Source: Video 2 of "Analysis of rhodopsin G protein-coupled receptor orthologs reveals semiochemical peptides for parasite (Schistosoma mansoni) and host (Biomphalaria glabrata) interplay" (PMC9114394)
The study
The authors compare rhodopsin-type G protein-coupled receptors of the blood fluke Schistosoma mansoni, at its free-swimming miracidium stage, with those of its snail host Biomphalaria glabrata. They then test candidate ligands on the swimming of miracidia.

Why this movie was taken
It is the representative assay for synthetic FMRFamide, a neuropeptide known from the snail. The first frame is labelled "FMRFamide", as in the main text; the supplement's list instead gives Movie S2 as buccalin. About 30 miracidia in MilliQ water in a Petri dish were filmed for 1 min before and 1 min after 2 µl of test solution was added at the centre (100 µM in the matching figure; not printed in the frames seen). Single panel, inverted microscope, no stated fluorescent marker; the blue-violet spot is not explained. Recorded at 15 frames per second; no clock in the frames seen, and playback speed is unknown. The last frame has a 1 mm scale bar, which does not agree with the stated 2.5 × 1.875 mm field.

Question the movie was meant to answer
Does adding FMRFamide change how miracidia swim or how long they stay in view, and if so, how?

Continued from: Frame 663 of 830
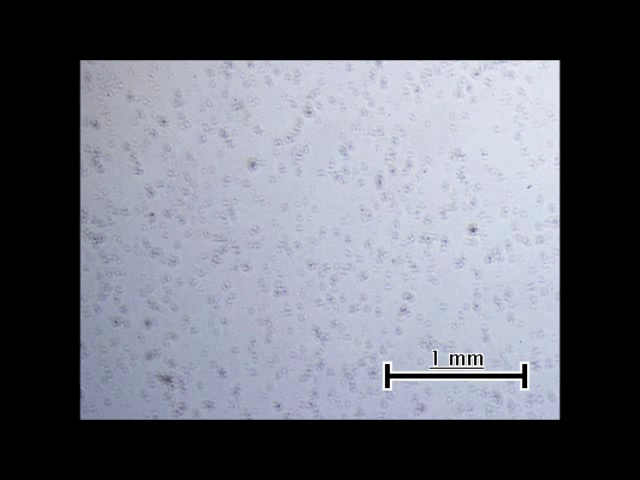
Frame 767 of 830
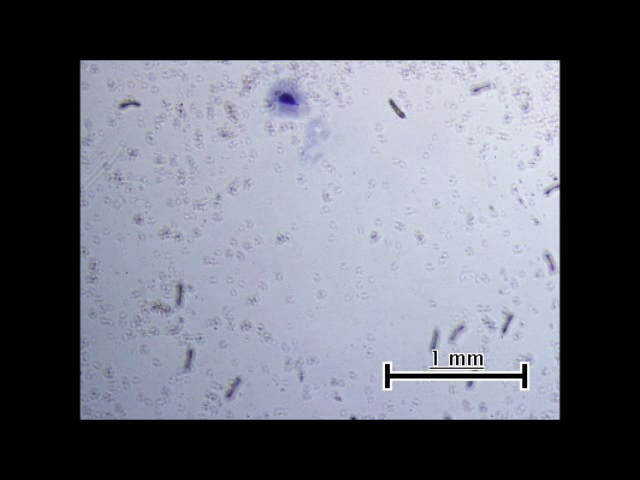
The miracidia have passed the test set in my earlier note: when the view returns to the drop-swept water, they are still gathered there. About 15 appear at first, then only five or six as the dish carries the view to the rim of the clearing, most on its particle-poor side. With the spot back in view and the dish still, roughly 12 to 15 remain in each sample, and about 12 now, against at most three near this spot before addition.

The emptiness farther out was therefore a matter of place, not a fading response. Nearly every position changes between samples, so cilia keep driving the larvae while turning back, slowing or fresh arrivals maintain the number. Bodies are mostly extended, some gently bent, and point in mixed directions, with no focus on one spot. That fits retention by steering, perhaps through peptide-sensitive neuromuscular receptors, without paralysis or sustained contraction. Individual paths remain unlinked, and a water-only drop is still needed to implicate FMRFamide.

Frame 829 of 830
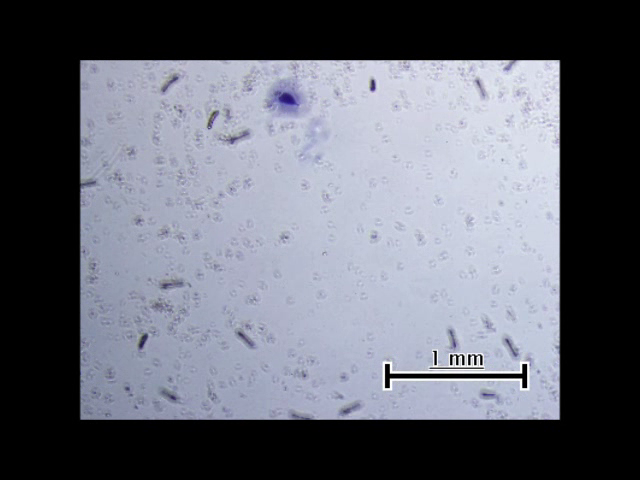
The miracidia are still gathered beside the addition site when the movie ends, with no sign that the effect is wearing off. The dish stays still throughout, so choice of view cannot explain this: roughly 11 to 16 larvae are visible in each view and about 16 now, half of those in the dish, against at most three near this spot before addition. Most settled particles hold their places, so no flow is herding the larvae.

One larva just below the spot shows directly how they can stay. It keeps its body curved, reorients repeatedly and moves only about 0.05–0.17 mm every two frames, so over some 26 frames it remains close to one place; baseline larvae covered about 0.9 mm per step. Another, farther off, stands almost end-on over one point for about 20 frames while small particles collect beside it, probably drawn in by its beating cilia, then tips flat and leaves. In a similar assay miracidia in snail mucus showed extension, contraction and rotation about the anterior point (PMC6358113).

Other larvae keep changing places and most are full length, so paralysis and lasting contraction are unlikely. Brief contacts end by the next views. The movie therefore shows retention near the drop, with slow, tightly turning larvae among the causes. It cannot show that FMRFamide receptors are responsible.

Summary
Miracidia swim by beating epidermal cilia and steer by shortening body-wall muscles on one side. Before addition (frames 1–229), larvae crossed almost straight, about 0.9 mm every two frames, at most three at once; about two-thirds of views were empty. If those frames are the stated minute, this is about 1.7 mm/s. The probable pipette tip arrived at 229–231. By 233 flow had swept particles from a broad patch, most likely carrying peptide much faster than diffusion could. About eleven larvae were in view by 349 and 17 of roughly 30 at 635. Near the drop some larvae stayed curved and advanced only 0.05–0.2 mm per two frames (557–565, 789–815), while outlying larvae still cruised at baseline pace (539–545, 611–613). The water's edge lay about 12 mm away, and no larvae were seen in outlying water at 649–663. When the view returned, 12–16 larvae were still beside the addition site (717–829). Local slowing and turning probably hold them; peptide receptors acting on cilia or muscle are a plausible but unseen cause.

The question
Yes for this drop; unproven for FMRFamide itself. Occupancy near the landmark rises from about 0.4 larvae per view to about eight at 301–437 and thirteen at 717–829, with the dish still in each stretch. Swimming changes too: steps shorten, bodies bend more often, and some larvae turn tightly in place. Because outlying larvae keep the baseline pace, a changed playback rate is an unlikely explanation. Average stay and turning rate are still unmeasured, since most paths cannot be linked in the crowd, and attraction may add to retention.

The paper's serotonin movie, from the same assay, stays at zero to seven larvae per view after its drop, so adding a drop does not always gather larvae, although serotonin may act itself. The buccalin movie does show a build-up, so the response is not unique to FMRFamide. In a closely similar assay, control analysis found no significant change in track tortuosity or aggregation (PMC6358113). No water-only movie accompanies this one. Videos 1 and 2 are printed "Buccalin" and "FMRFamide", so the supplement's list has probably swapped its first two entries.

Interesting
1. Slow, curved larvae were found near the drop and straight, fast ones in outlying water (557–613). Miracidia may switch state on meeting the peptide instead of homing to a point. Confidence is moderate for the contrast, low for the mechanism, since few larvae could be followed. Tracking larvae around a dyed peptide drop, with dyed water as control, would relate speed and turning to local concentration.

2. Strongly bent or touching bodies made up about 3% of baseline bodies, about 20% soon after addition (251–437) and 8% at the end (773–829), though larvae were still gathered. Steering muscle may respond strongly at first and then adapt. Confidence is low, because contacts inflate the measure. High-speed tracking of curvature and speed under uniform peptide, with repeated doses, would test this.

3. One larva stood end-on over a point at 801–823 while particles collected beside it, then swam off. It may have been probing the floor with its anterior end, as in host searching, or was briefly held by debris. Confidence is moderate for the posture, low for its meaning. Side-view imaging of larvae over peptide-treated and plain surfaces would separate these.

